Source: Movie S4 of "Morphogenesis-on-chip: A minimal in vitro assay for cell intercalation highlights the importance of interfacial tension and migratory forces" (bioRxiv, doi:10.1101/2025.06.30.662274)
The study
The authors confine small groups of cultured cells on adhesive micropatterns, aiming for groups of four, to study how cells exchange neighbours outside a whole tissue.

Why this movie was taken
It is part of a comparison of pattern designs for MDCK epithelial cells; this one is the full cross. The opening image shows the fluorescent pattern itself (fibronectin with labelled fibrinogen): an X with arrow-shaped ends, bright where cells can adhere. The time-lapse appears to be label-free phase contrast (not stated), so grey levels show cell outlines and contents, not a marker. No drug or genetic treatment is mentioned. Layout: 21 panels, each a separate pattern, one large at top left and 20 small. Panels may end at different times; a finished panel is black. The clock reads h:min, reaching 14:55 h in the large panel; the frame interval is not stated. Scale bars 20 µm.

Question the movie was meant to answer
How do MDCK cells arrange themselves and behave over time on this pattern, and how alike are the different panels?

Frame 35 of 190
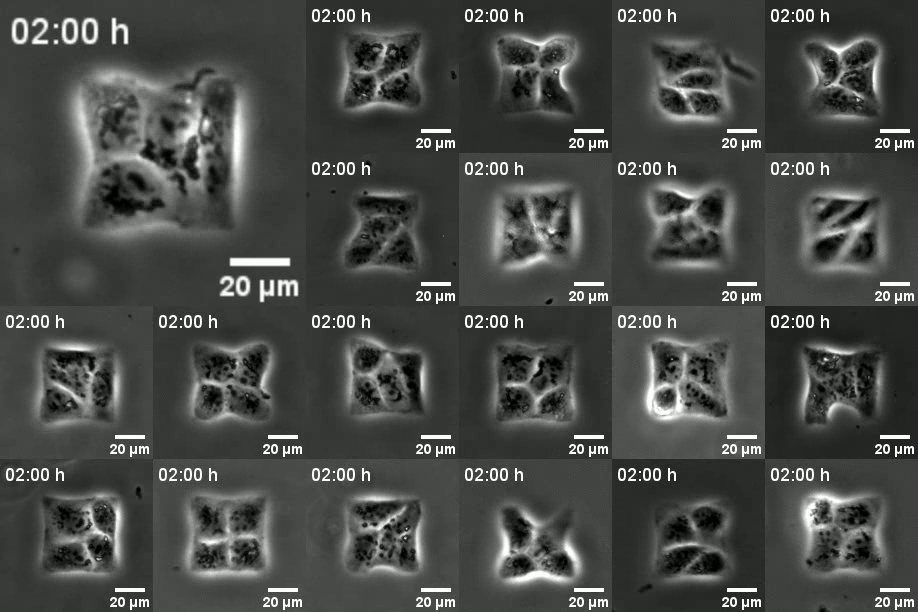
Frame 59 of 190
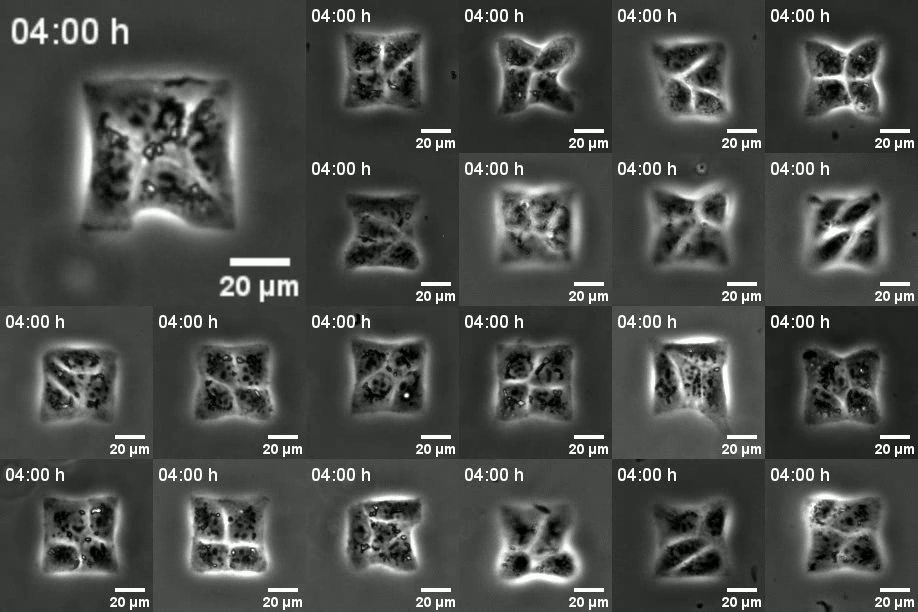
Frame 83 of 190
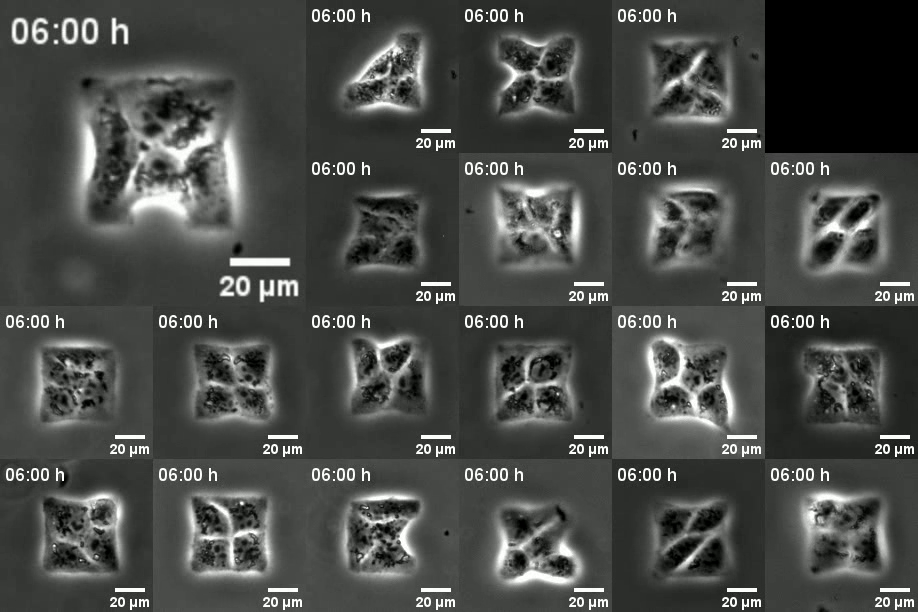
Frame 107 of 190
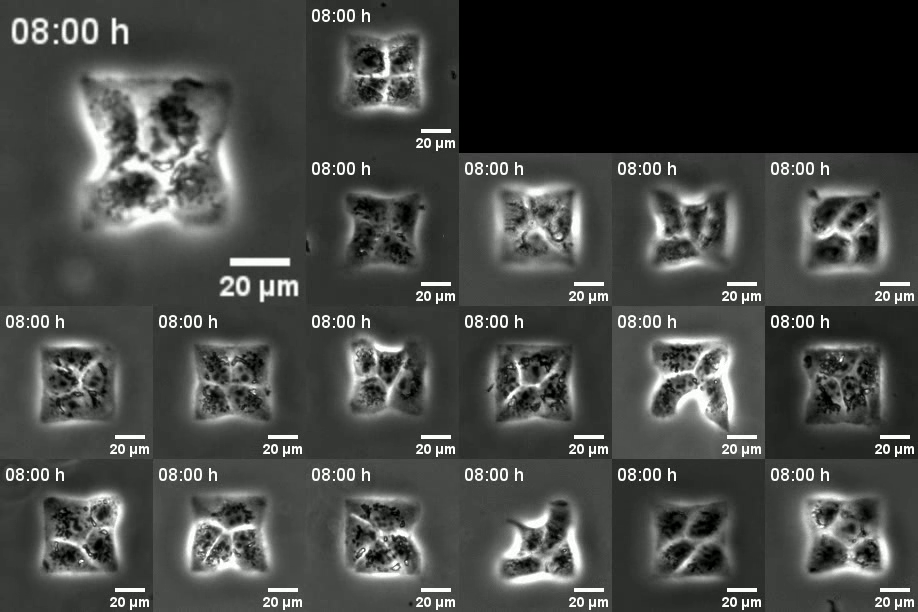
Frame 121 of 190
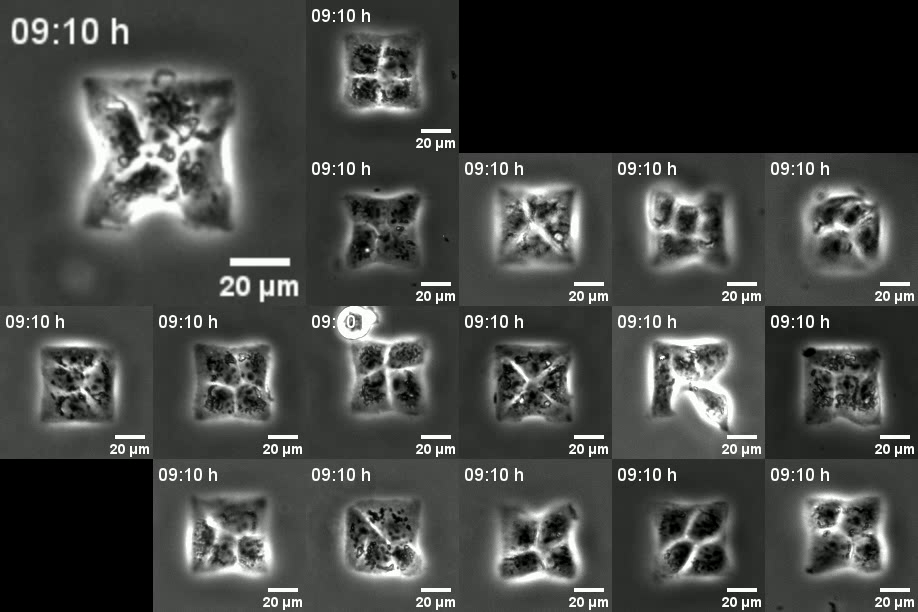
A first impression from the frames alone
A dark curved rod rides the upper edge and follows both reversals of group rotation. Seen: a dark, bent rod appears near the upper-right corner at 00:55. It drifts toward the middle of the top edge by about 04:30-05:25, shifts back to the right by about 07:15-08:00, then moves left from about 09:00. It reaches the upper-left corner by about 11:45 and stays there as a hook. By eye the last run covers roughly 20 µm in under 3 h. These phases match the counterclockwise, clockwise, counterclockwise turns inferred from cell shape. Inference: it is probably debris stuck to the cell surface, because similar dark worm-like bodies drift past other panels (for example near the first small second-row group at 02:15). It would then be an accidental tracer that moves with the cells and confirms the rotation independently. A cell-owned structure, such as a dense organelle or edge fold, is also possible. The notes do not mention it.

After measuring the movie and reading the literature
A stray fibre slides along a cell cluster's edge
A bendy dark thread, most likely floating debris, stays at the upper edge of one four-cell group for 14 hours and is moved back and forth, but it often moves further than the cells turn, and sometimes the opposite way, so it is not a faithful marker of their rotation.

What cannot be tested comes first. There is no surface or membrane label, so whether the rod lies outside the cell, and what moves it, are inferred. The reader's test, rod angle against group rotation, was run and came out mostly against the match.

The first reader saw a dark curved rod on the upper edge of the large MDCK group and proposed that it is stuck debris confirming two reversals of rotation. The rod is real. It appears at 00:40-00:50 at the upper right and can be followed to the end, with short spells hidden by granules. A tracker seeded in one frame gives the same path as the seeded one. The rod is mostly 13-18 µm long, does not grow steadily, and bends from straight to arched to hooked. Its end projects beyond the cell outline early on, and dark bodies drift by just before it arrives. Stuck debris is the plain reading, at about 80%.

The reversals are also real. Optical flow without the rod strip gives about 35 degrees counterclockwise, 20 back, then 45 counterclockwise, and recovers test rotations.

The rod does not follow them closely. It goes the group's way in 7 of 10 intervals and 15 of 22 half-hour steps, but the rates correlate only weakly (r 0.25-0.32; p 0.047 or 0.20 depending on the track). It goes the opposite way in 3 of 10 intervals, travels twice the angle at frames 130-150, and stays parked while the group turns another 16 degrees. It is coupled in part to the granules of the cell beneath (r=0.72), yet direction agrees in only half of those steps, and it travels further.

A second rod, in row 4, panel 4, moves about 35 degrees to the right corner while that group turns about 6, and does not return with it. In 2 of 2 rods compared, then, rod and group motion separate. A dark clump in Movie S1 is also held at an edge; the other four movies opened were not a fair test for absence.

The paper and the MDCK figures opened do not show or mention the rod. The nearest opened paper shows beads carried inward by actin flow (PMC5299216); only the sideways edge path differs, in two or three accidental bodies without a denominator. This is a minor caution against using stray debris as a rotation tracer. Apical beads with a membrane label would test it.

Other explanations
1. Faithful tracer of whole-group rotation: about 5%. For: same direction in 7 of 10 intervals and 15 of 22 half-hour steps; manual p=0.047. Against: 3 of 10 opposite, twice the angle at f130-150, parked while the group turned 16 deg.
2. Cell-owned structure (fold, retraction fibre, midbody remnant, dense organelle): about 17%. For: long contact, strong bending, passes into dark granules at f88-95, and the second rod has no seen arrival. Against: sudden appearance and projection outside the outline of rod 1, similar bodies free in the medium.
3. Living filament: about 2%. Against: no growth or multiplication in 14 h; antibiotics in culture medium.
4. Replacement by another object: 5-10% (overlaps with the others), possible only across f22-24 or f88-95.
5. Stage drift: excluded; a fixed out-of-focus spot moves a few px against up to 100 px for the rod.

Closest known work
Nearest: PMC5299216 (opened, selected passages): coated beads bound to the lamellipodial surface of Swiss 3T3 fibroblasts are carried inward by actin flow. Same: a cell moves an object at its surface. Differs: controlled bead and inward path; here an unidentified fibre moves mostly sideways along an MDCK edge. PMC9943890 (opened, selected passages): T84 clusters rotate in a persistent direction and it cites direction switching in confluent MDCK. Same: epithelial rotation. Differs: no attached object; here four cells reverse on an X pattern. What is left as new is only the sideways, edge-held path of two or three accidental bodies. PMC11285874 and PMC4824460 were search hits, not opened.

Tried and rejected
Lag between rod and group: best lags -18 and +17 frames, inconsistent. Flow just beneath the rod: -17 vs -61 px at f130-150, but the box contains deep granules, not surface cortex. Growth as a sign of life: no trend. Drifting-body counts: 20 hits in the S4 large panel and 37 in S1 include some false hits; 1004 and 598 in S2 and S3 are mainly cell-edge false hits and were discarded. Significance from position correlations (r=0.77 nucleus, 0.98 granules) was not used, because slow drifts correlate easily; those values do speak for some coupling to the host cell.

